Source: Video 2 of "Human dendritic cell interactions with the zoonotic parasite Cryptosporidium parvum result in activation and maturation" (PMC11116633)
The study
The authors grow dendritic cells from blood monocytes of healthy human donors, using GM-CSF and IL-4 for six days, expose them to C. parvum oocysts and sporozoites in culture, and test how the cells respond.

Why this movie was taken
It is one of two live recordings made to follow cell shape and movement with the parasite present, either directly or after overnight pre-treatment with bacterial lipopolysaccharide (LPS). The file has no caption; from the order in the text it is probably the LPS pre-treated condition, but this is not certain. Single panel, label-free 3D holotomographic microscopy (60x): grey shows refractive index, blue is Hoechst, which stains DNA (nuclei). Parasites were labelled with fluorescein, but the green channel is not listed as recorded. One image per minute; the printed clock (hours:minutes) runs from 00:00 to 04:09. Scale bar 20 µm.

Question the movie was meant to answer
How do the shape and position of the dendritic cells behave over several hours with the parasite present?

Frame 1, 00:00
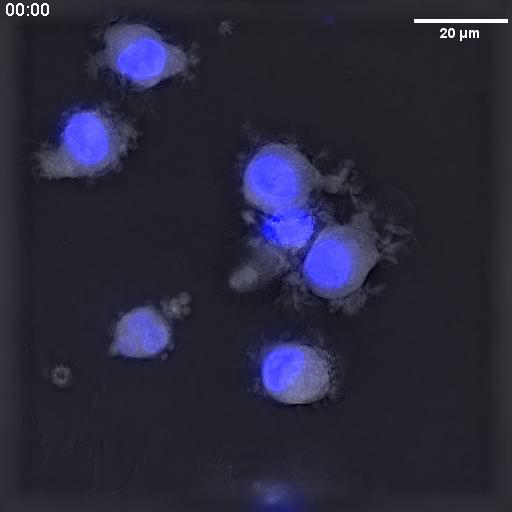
These are human dendritic cells derived from blood monocytes, the sentinels that sample their surroundings, engulf microbes and present the pieces to T cells. Actin drives their thin veils and dendrites, which enlarge the surface for capture and contact. LPS, sensed through TLR4, is known to mature such cells: antigen uptake eventually falls, while dendrites and co-stimulatory molecules increase. *C. parvum* normally infects gut epithelium, its sporozoites leaving oocysts about 5 µm wide; the experiment asks how dendritic cells behave when they meet it directly.

At the start, the cells are loosely scattered, with compact bodies about 15 µm across and large Hoechst-stained nuclei, often off-centre. Most already extend ruffled, branching membrane, most richly around a cluster of three nuclei, so their surfaces look active; this fits maturation but does not prove LPS treatment. The lower-left cell is smaller and smoother. The middle nucleus of the cluster is bright and uneven with little visible cytoplasm, perhaps because its cell is squeezed, lies at another depth, or is unhealthy.

A free ring about 4 µm wide is the right size for an oocyst, and small bodies adjoin the smoother cell, but without the fluorescein signal neither can be identified as parasite. Movement cannot yet be judged.

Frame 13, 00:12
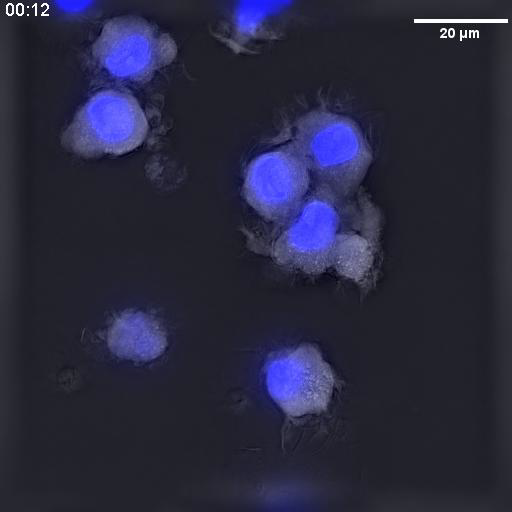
The dendritic cells are motile and restless, but unequally so. In the cluster, the right-hand cell crawls up past its neighbours: its nucleus travels about 25 µm, mostly after 00:04, or roughly 3 µm/min. Ruffles gather on that side first; the nucleus then narrows and advances while cytoplasm trails behind, as expected if actin pushes the front and myosin contraction draws the nucleus forward. The nuclei overlap at 00:08, so their identities are likely rather than certain.

The middle cell retracts its pale lobe and now shows granular cytoplasm around a fuller nucleus, so it was more likely squeezed or out of plane than unhealthy. The two upper-left cells draw close together, and new cells come and go at the edges, while the small smooth cell barely moves.

A faint body about 8 µm wide crosses at about 5 µm/min. It is too large for an oocyst and carries a weak Hoechst signal, so it may be a DNA-bearing remnant of a dying cell, probably drifting. No uptake is visible, so nothing links this movement to parasite.

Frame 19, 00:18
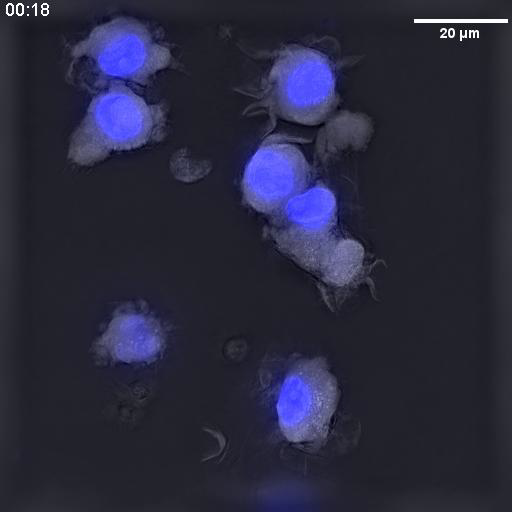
The cluster is breaking up because its uppermost dendritic cell polarises, turns and crawls away. Its nucleus barely moves until 00:14, while veils build on the side it then follows; it next heads up and away, at about 4–5 µm/min. Its nucleus rounds up as a gap opens behind it, leaving thin bands near its former neighbour, so the contact was probably only transient. A pale lobe without Hoechst follows, perhaps a trailing rear or another cell out of plane.

The cell whose nucleus was first in the middle of the cluster now lies lowest and stretches instead: its nucleus flattens against the cluster's upper-left member, which from here is the middle cell, while dendrites spread from the opposite end. The bottom cell extends a tapered process and loses it by 00:16, suggesting quick actin turnover. The small lower-left cell now ruffles too, so it is less inert than it seemed.

Ring-like bodies approach this cell, and one about 5 µm wide passes the bottom cell; a sickle-shaped object looks long for a sporozoite and may be shed membrane. None is visibly engulfed.

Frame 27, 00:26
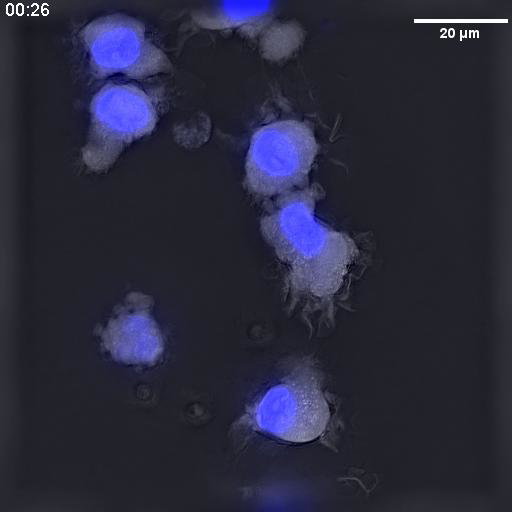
The remaining cluster pair now pulls apart because the lower dendritic cell commits to its dendrite-rich end. Its nucleus, flattened against the middle cell at 00:18, turns and elongates along the cell axis by 00:22. It then slides about 5 µm into the cytoplasm, waisted as if squeezed, while dendrites ahead fan out. Actin at that end probably sets the direction, with the stiff nucleus pulled or pushed after it. The middle cell shifts about 5 µm the other way, so the contact loosens from both sides.

The departing upper cell covers about 20 µm and reaches the field edge, which cuts off part of its nucleus. Its pale lobe keeps pace throughout and is still in view, making an attached rear likelier than a separate cell.

The middle cell extends a thin process to the faintly Hoechst-positive body, about 8 µm wide, at 00:25; the process has largely faded a minute later, so this looks like brief probing, though it could have left focus. The ring-like bodies stay outside the cells, and I see no uptake.

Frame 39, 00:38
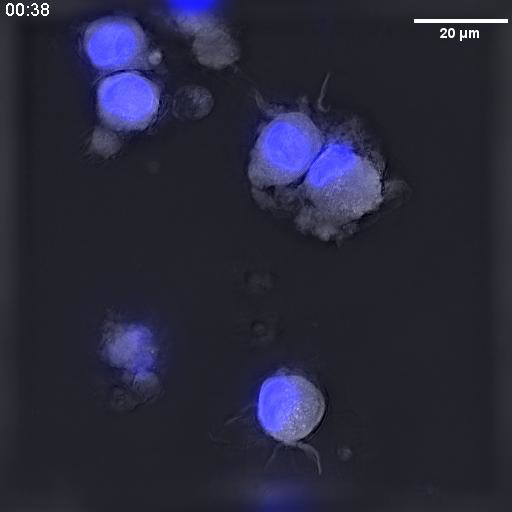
The lower dendritic cell reverses polarity and rejoins the middle cell, so my earlier note that the pair was pulling apart described only a brief detour. Its lower dendrites shorten and veils appear on its upper right side by 00:30, before the nucleus moves far. After 00:32 the nucleus climbs about 13 µm, bends around a notch at 00:34, then flattens against its neighbour by 00:38. Actin has probably built a new front there while the soft, deformable nucleus was forced around; why it turned back is unclear.

The departed upper cell also turns round. It creeps along the field edge until about 00:34, while thin straight fibres, probably retraction fibres, run from its pale lobe toward the middle cell; by 00:38 the lobe is heading back along them.

The bottom cell withdraws its upper veil and rounds up, yet grows thin processes below, one curling into a closed loop at 00:35: membrane alone can mimic a ring.

One ring-like body drifts about 30 µm past another without being captured. A third sits beside the small cell, whose lobe reaches it by 00:38; uptake is not shown and parasite identity remains unproven.

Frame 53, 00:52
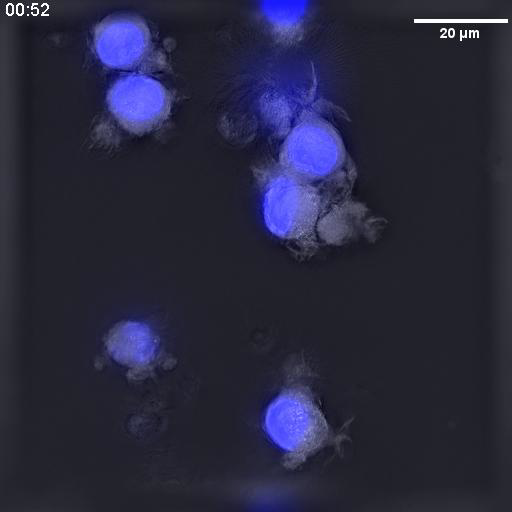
The lower dendritic cell swings around its neighbour, turning its polarity for a third time. Its nucleus stays against the middle cell until about 00:43, then thins into a strip along the contact and slips beneath it, moving about 14 µm, mostly by 00:50. Cytoplasm follows to fill in behind the nucleus, while a pale lobe on the old side shrinks by 00:52. Probably the nucleus led and myosin contraction is now drawing in the rear. The middle cell shifts about 5 µm, perhaps pushed.

The cell that had crawled off to the field edge returns with its Hoechst-free lobe in front and reaches the middle cell by about 00:45, so the lobe that trailed on the way out leads on the way back; its nucleus then blurs, probably at another depth. A different nucleus appears at the edge behind it.

The bottom cell swaps its lower processes for a veil above and dendrites to one side. The small cell withdraws its lobe, and the ring-like body it had touched is seen separate from it by 00:40 and apparently stays close by until about 00:47, so that contact ended without uptake.

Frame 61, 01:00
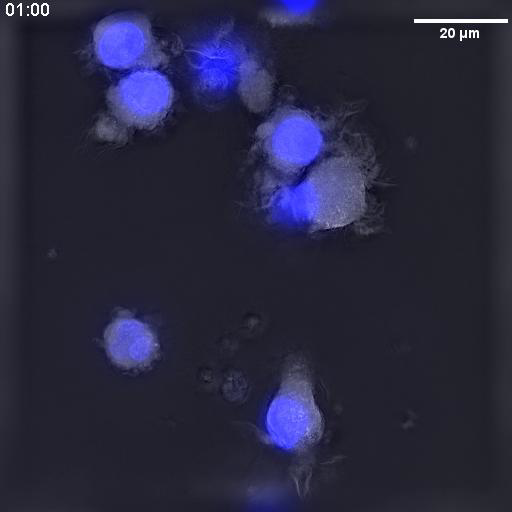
The lower dendritic cell turns its polarity again. Its pale lobe is drawn in by 00:55; granular cytoplasm then broadens on that same side, dendrites spread around it, and the nucleus, after following about 5 µm, ends at the opposite edge. That side was therefore not simply a rear being retracted, as I suggested. Probably actin rebuilt a front there before the nucleus could follow; the nucleus also blurs, so part of it may have tilted out of plane.

The returned cell leaves toward the upper-left pair, its nucleus covering roughly 13 µm. Its pale lobe stays as the rear beside the middle cell, so this contact was brief too. The free 8 µm body moves about 12 µm alongside the nucleus by 00:58 and then overlaps it, its outline still complete. The cell may be dragging it or only passing at another depth; uptake is not shown.

The bottom cell thickens its upper veil into a stalk and replaces its side dendrites with lower ones, without moving its nucleus.

Ring-like bodies approach it, the largest travelling about 20 µm but slowing. This 8 µm body carries weak Hoechst signal, unlike the rings near 5 µm, so it looks more like a cell remnant than an oocyst. Flow probably carries them; none is captured.

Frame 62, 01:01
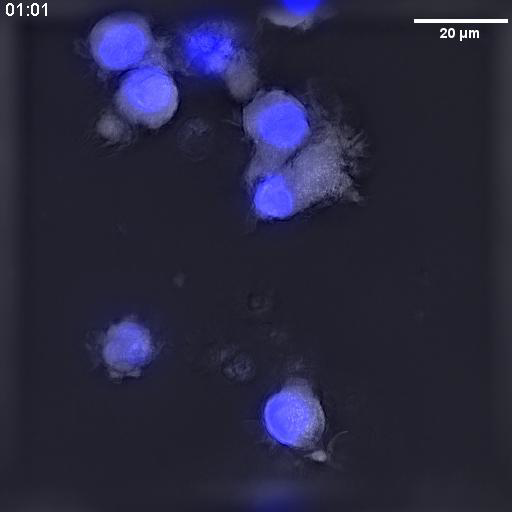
The middle and lower dendritic cells shift together toward the upper-left pair, their nuclei moving about 3–5 µm. The cells and bodies differ from the previous image by roughly as much as five ordinary minutes bring, more than in any earlier one-minute step, so the recording probably paused here although the printed clock advances by one minute. The cells were then crawling nearer 1 µm/min than jumping. The departing cell moves similarly, and its pale rear stays almost against the middle cell, so that contact is less brief than I suggested. Adhesion could be coupling them, though each may be crawling separately; the upper-left pair and bottom cell barely move, which argues against stage drift.

The lower cell's nucleus now leads, while its dendrite-rich margin draws in by about 5 µm. My proposed new front on that side therefore did not carry the cell forward; it may have been exploratory, or overridden by the neighbour's pull. The nucleus also looks compact and sharp again, so its earlier blur was probably depth.

The bottom cell shortens its stalk and loses its lower processes. A bright body about 3 µm wide at its edge could be membrane or a particle. The 8 µm body that overlapped the departing cell now lies free below it, so it was not taken up. The ring-like bodies move 4–5 µm roughly together, as flow would carry them.

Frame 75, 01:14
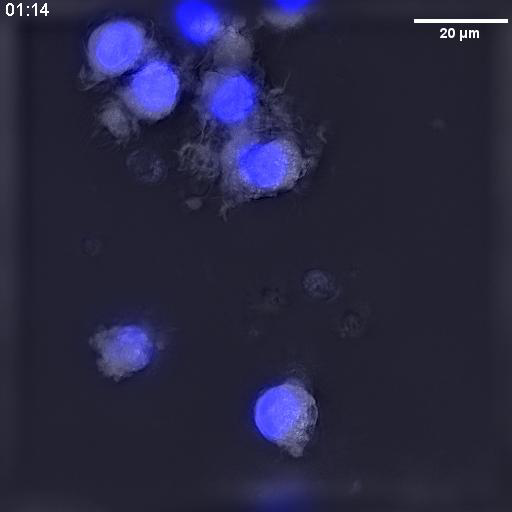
The three dendritic cells now move toward the upper edge almost as a chain, while the upper-left pair stays nearly still. The middle cell's nucleus advances about 12 µm, mostly before 01:08. The departing cell's nucleus and its pale rear each travel about 7 µm, so a small gap opens behind that rear.

The lower cell follows by collapsing its old side: its long granular body shortens and rounds around the nucleus by 01:08, probably through myosin contraction, leaving wispy fibres behind. From then, dendrites and a ruffled veil grow on the opposite side, so polarity reverses again. Pale cytoplasm still bridges it to the middle cell, consistent with adhesion but not proof of pulling.

The bottom cell draws its bright edge body into a short, tapering lobe, so this was more likely membrane than a particle. The small cell builds a lobe without travelling.

Two ring-like bodies, 7–8 µm wide, drift in opposite directions, so uniform flow no longer explains them. They look large for oocysts, and neither is captured.

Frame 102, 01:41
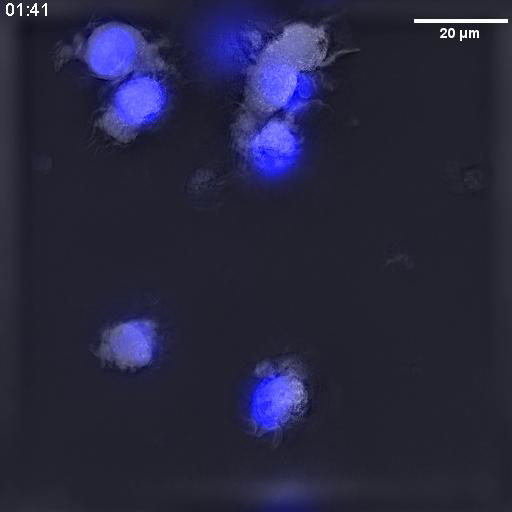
The lower dendritic cell overtakes the middle cell, so the chain reorders instead of advancing as a unit. Its nucleus swings around the neighbour's left flank by 01:23, then climbs past until about 01:36, roughly 35 µm in 22 minutes; the nuclei come close together, so identities are likely, not certain. Right-side ruffles at 01:14 therefore did not set its course, weakening my reading of another completed polarity reversal.

By 01:41 granular, nucleus-free cytoplasm extends about 10 µm ahead, with dendrites at its tip, while the nucleus sits further back. Actin has probably built a new front, though the nucleus may also be sliding rearward. A bright Hoechst sliver at its flank is probably its own nucleus, showing where dense cytoplasm no longer covers it. The middle cell drops behind but stays in contact.

The third cell of the chain does not leave. Its nucleus blurs after about 01:30, passes behind the new leader and emerges as a diffuse glow on the side of the upper-left pair by 01:41, so it is probably crawling over or under its neighbour.

The bottom and small cells each show a rounded, thin-walled lobe at 01:23, gone by 01:28: probably a bleb or folded veil, as both stay attached. The 8 µm body lingers below the cluster, still uncaptured.

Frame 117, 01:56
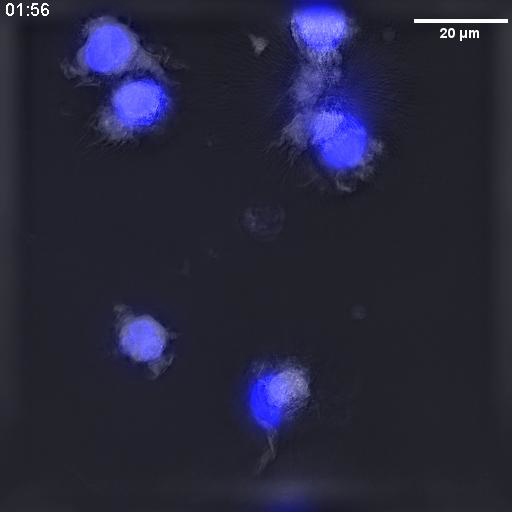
The leading dendritic cell moves in two steps, front first and nucleus second, which supports my reading of a newly built front. Until about 01:46 its granular cytoplasm and dendrites broaden ahead while the nucleus stays behind; between 01:48 and 01:51 the nucleus surges about 10 µm into that space, then slows at the field edge. Actin probably opens the path, and myosin contraction then brings the nucleus through, leaving stretched cytoplasm that still seems to reach the middle cell.

The middle cell moves sideways about 14 µm, mostly after 01:48, its dendrites trailing. Its Hoechst signal looks two-part, probably because dense granular cytoplasm covers one side of a single nucleus. The third cell's out-of-focus nucleus drifts in beside it and overlaps the pair from about 01:54, so some of the cytoplasm between leader and middle cell may belong to that cell.

A thin process of the middle cell reaches toward the 8 µm body at 01:42, and around 01:48 a faint veil seems to touch it, yet the cell moves off without it: contact, perhaps, but no capture.

The bottom cell loses its upper lobe and extends a roughly 10 µm process below within a few minutes; the small cell ruffles but hardly travels.

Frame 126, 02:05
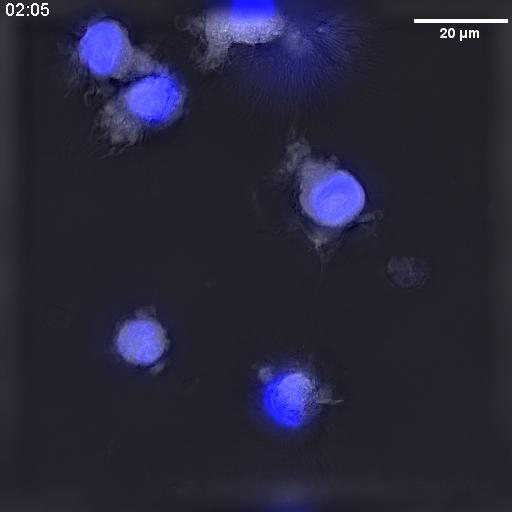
The middle dendritic cell breaks from the leader. The cytoplasm between them thins and a gap opens beside the middle cell by 01:58. Its nucleus is already moving at 2–3 µm/min around 02:00, and at 02:02 it lies about 7.5 µm further on than at 02:01. Cells and bodies shift by several minutes' worth in that one step, so the recording probably paused again; afterwards this nucleus crawls at 1–2 µm/min. A sudden release of a holding attachment is therefore not shown, and steady crawling with gradual detachment explains the separation equally well. By 02:02 fine fibres trail back toward the old contact and long spikes project elsewhere, most of them shortened by 02:05.

A diffuse Hoechst signal stays behind while the middle cell shows one crisp nucleus, so the middle cell is not binucleate. The remaining lobe of the bridge lies beside this diffuse nucleus, so it may be the third cell's rear rather than the leader's, and the trailing fibres could lead to either cell.

The leader turns toward the upper-left pair, granular cytoplasm and ruffles spreading beside its nucleus. The bottom cell loses its long process within two minutes and later grows short ones elsewhere.

The 8 µm body drifts over 30 µm. Its largest step falls in the same probable pause, so no speeding-up near the middle cell is shown; it remains uncaptured.

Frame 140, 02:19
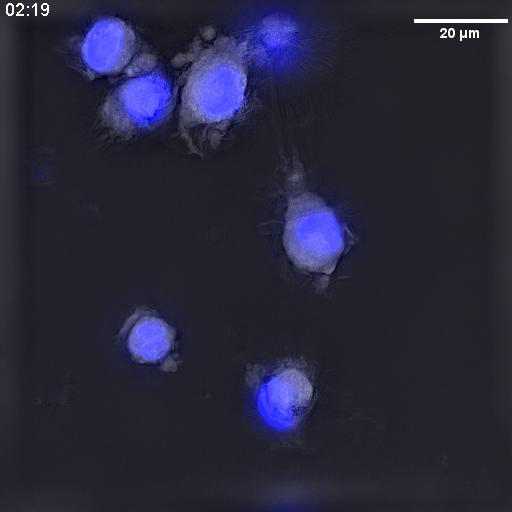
The leading dendritic cell reverses away from the field edge and settles close beside the upper-left pair, re-forming a cluster. Its nucleus covers about 20 µm, quickest between 02:07 and 02:10 and again after 02:14, while curling dendrites gather below it. By 02:19 it is broader, with small rounded lobes, perhaps blebs. The diffuse Hoechst signal beside it sharpens by about 02:10 as that nucleus comes back toward focus. It resolves into a separate dendritic cell with its own pale lobe, probably the third member of the earlier chain, which wanders off and then swings back toward the leader.

The middle cell slows from 1–2 to 0.6 µm/min and becomes a teardrop. Fine fibres still run from its stalk toward the old contact, probably retraction fibres whose residual adhesion restrains it; cytoplasm now fills in ahead of the nucleus.

The 8 µm body, after more than an hour near the cells, leaves the field at 5–8 µm/min, far from any of them; bulk flow fits this best. A small, faint Hoechst-positive body appears left of the cells: parasite or DNA-bearing debris, but untouched.

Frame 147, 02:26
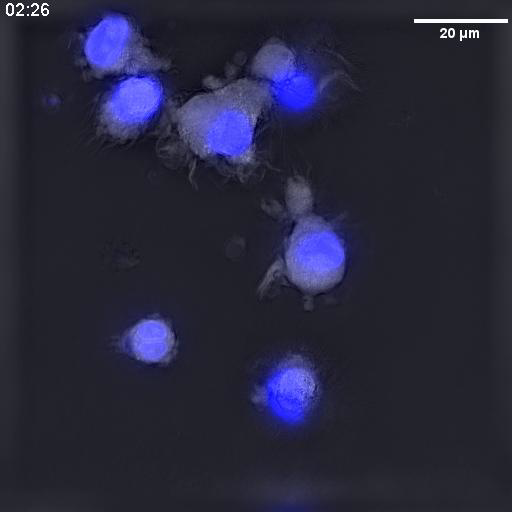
The leading dendritic cell stretches between its neighbours while its nucleus slides about 8 µm toward its dendrite-rich lower edge. Granular cytoplasm stays behind, broadening toward the upper-left pair and the recently resolved cell. Contact on both sides may hold the body in place while actin and myosin shift the nucleus, so this is more repositioning than whole-cell travel.

The neighbouring cell moves nucleus-first, covering about 12 µm and coming sharply alongside the leader; a pale lobe is left behind it, likely the rear.

The middle cell still advances only about 0.5 µm/min. Its frayed stalk shortens and rounds into a knob by 02:24, yet a few fine fibres still stretch from this knob to the leader's flank at 02:26, fainter than before. Some residual attachment has therefore probably survived the shortening of the stalk, and the approaching leader now stands close to their far end. A curled veil below is replaced by one to the side.

An oocyst-sized ring drifts near this cell, and the small Hoechst-positive body travels about 15 µm; neither is captured.

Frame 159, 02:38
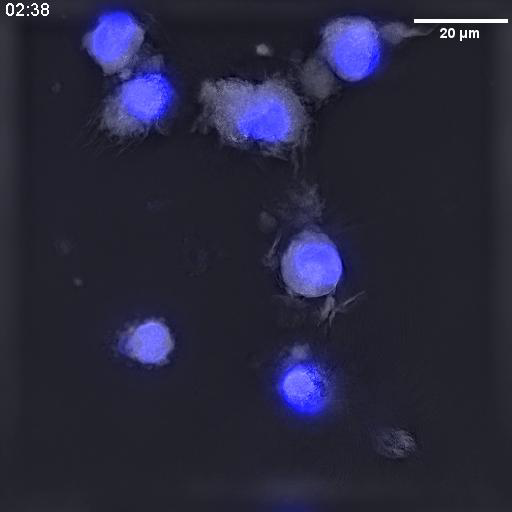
The upper cluster loosens as two dendritic cells move off after a pause. The leader's nucleus barely shifts until about 02:34, then moves roughly 8 µm away from the upper-left pair in four minutes while granular cytoplasm trails, opening a gap. Its neighbour also stalls until about 02:32. It then raises a veil on its outer side, and its nucleus follows about 13 µm, with a tapered process ahead. The pale lobe stays behind near the leader, confirming it as this cell's rear. Probably actin opens each new front and adhesions then release, but whether one cell draws the other is a guess.

The middle cell creeps about 2 µm the opposite way, rounding up as its knob frays. Fine fibres between that knob and the leader persist through the interval, easiest to see from 02:28 to 02:36, so the two cells remain linked or at least share an old track. It also sends spiky processes toward the bottom cell.

A ring about 4 µm wide hangs beside the middle cell's thin side process, which seems to touch it at 02:36, but is not enclosed.

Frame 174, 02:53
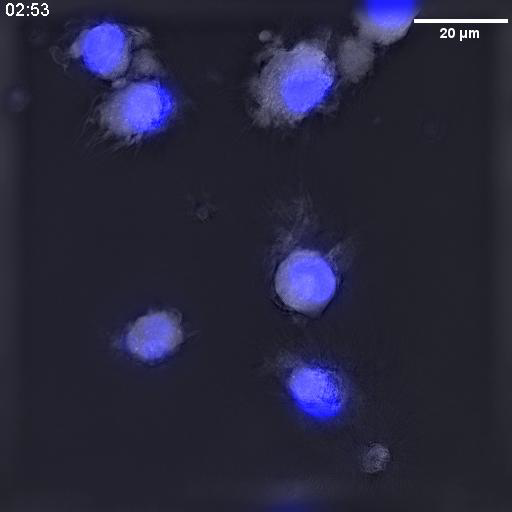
The leader and its neighbour now move off toward the upper edge in sequence. The neighbour first goes sideways about 8 µm until 02:41, doubles back slightly, then climbs sharply by 02:50 and is partly out of the field. Its pale lobe stays beside the leader, then follows with a lag, as expected of a rear drawn in after the nucleus. The leader gathers its trailing cytoplasm into a ruffled body by 02:46 with little nuclear travel; after 02:50 its nucleus advances about 7 µm toward that lobe. Contact guidance or towing could explain this order, but the cells may simply share a direction.

The middle cell creeps about 3 µm the other way and withdraws its lower spikes; its knob frays into a fibrous veil. Faint fibres still stretch from it toward the leader around 02:50.

A 4–5 µm round body, the right size for an oocyst, rests against that knob until about 02:45. It then passes across the veil and drifts off with its outline intact by 02:48, so the cell touched it for several minutes without holding it or taking it up. Its identity remains unproven. The bottom cell elongates, extending a frayed veil.

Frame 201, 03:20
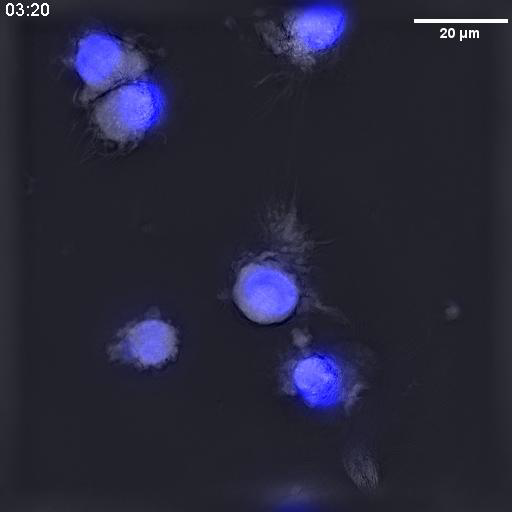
The leader and the middle cell now separate further, but thin tethers outlast their parting. The leader's nucleus climbs about 13 µm by 03:06, then nearly stalls; its rear meanwhile tapers into long fibres aimed back at the middle cell. These are probably retraction fibres, so both cells seem to contribute to the strands between them. The neighbour leaves the field, and its pale lobe is gone by 03:20.

The middle cell swings about 9 µm sideways, mostly between 02:58 and 03:06, while its fibrous veil stays almost in place, as if still anchored; about 3 µm of this falls between 03:02 and 03:03, where the recording probably paused. On its leading side a curved process at 03:00 is replaced within a minute by a thin-walled, slightly angular loop 5–6 µm wide, close against the cell until 03:02 and gone by 03:03. A ruffle curling on itself explains this better than an oocyst; whether it enclosed anything is not shown.

The upper-left pair presses together along a broad contact by 03:11. Below the bottom cell, a round 6 µm body stretches into a striated fan without drifting away, which suggests attached membrane rather than a walled oocyst.

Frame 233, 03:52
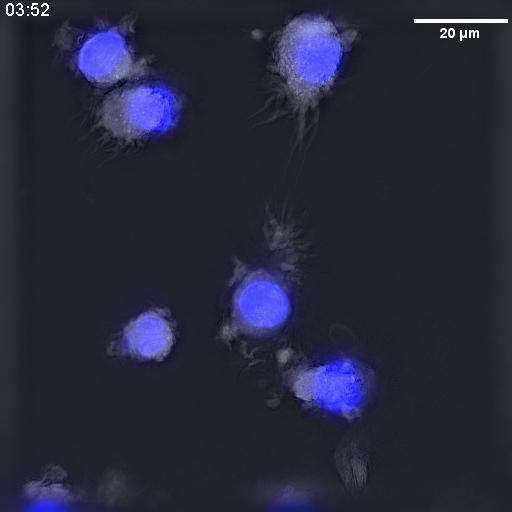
The leader reverses and returns, so the separation in my last note was temporary. Its nucleus comes about 7 µm back toward the middle cell, mostly between 03:25 and 03:36, then nearly stalls while granular cytoplasm spreads around it. By 03:47 its rear fibres thicken into a branching cone whose finest strands reach toward the middle cell's veil. Tether tension may have contributed, but the middle cell still creeps about 2.5 µm away, so active repolarisation is equally plausible.

The middle cell loses its dense granular rim, perhaps by flattening, then ruffles on its far side after 03:41. The bottom cell's nucleus shifts about 5 µm, leaving cytoplasm toward the middle cell. The striated fan hardly follows it, suggesting anchorage to the substrate; its owner is now unclear.

The upper-left pair's broad contact narrows. A heavily veiled dendritic cell enters at the edge, veils from about 03:37 and nucleus by 03:40, throws out a long tapered process around 03:45, and is largely gone by 03:52.

A body about 4 µm wide lingers between the middle and bottom cells, unlike the drifting rings: tethered membrane or a held particle, but uptake is not shown.

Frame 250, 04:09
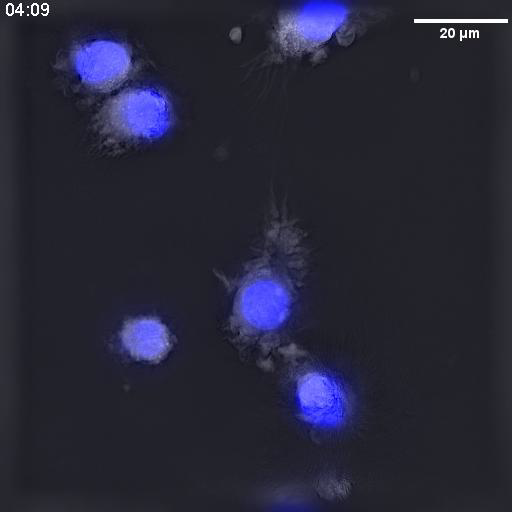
The leader turns away again, undoing its return, while the bottom cell makes a short detour. The leader's nucleus climbs about 8 µm, some 3 µm of it by 03:58, and starts to leave the field. Its largest single step, over 2 µm, falls between 04:03 and 04:04, where several cells shift at once and the recording probably paused, so a second burst of crawling is not shown. Its branching rear cone shortens to wisps, probably through myosin contraction and release of adhesions; one faint strand still points at the middle cell, whose nucleus hardly moves while its veil stays anchored.

The bottom cell's nucleus moves about 6 µm toward the middle cell by 04:00, then backs off about 5 µm by 04:06, 3 µm of it across the same probable pause, leaving processes that nearly meet its neighbour's ruffles. The body between them joins these shifting lobes, favouring membrane over an oocyst. The striated fan shrinks and shifts about 6 µm toward a cell at the lower edge, so my substrate anchorage was at best temporary; it may be that cell's rear. The small cell rounds up.

Throughout, these cells repolarise and touch repeatedly, but no parasite uptake is shown.

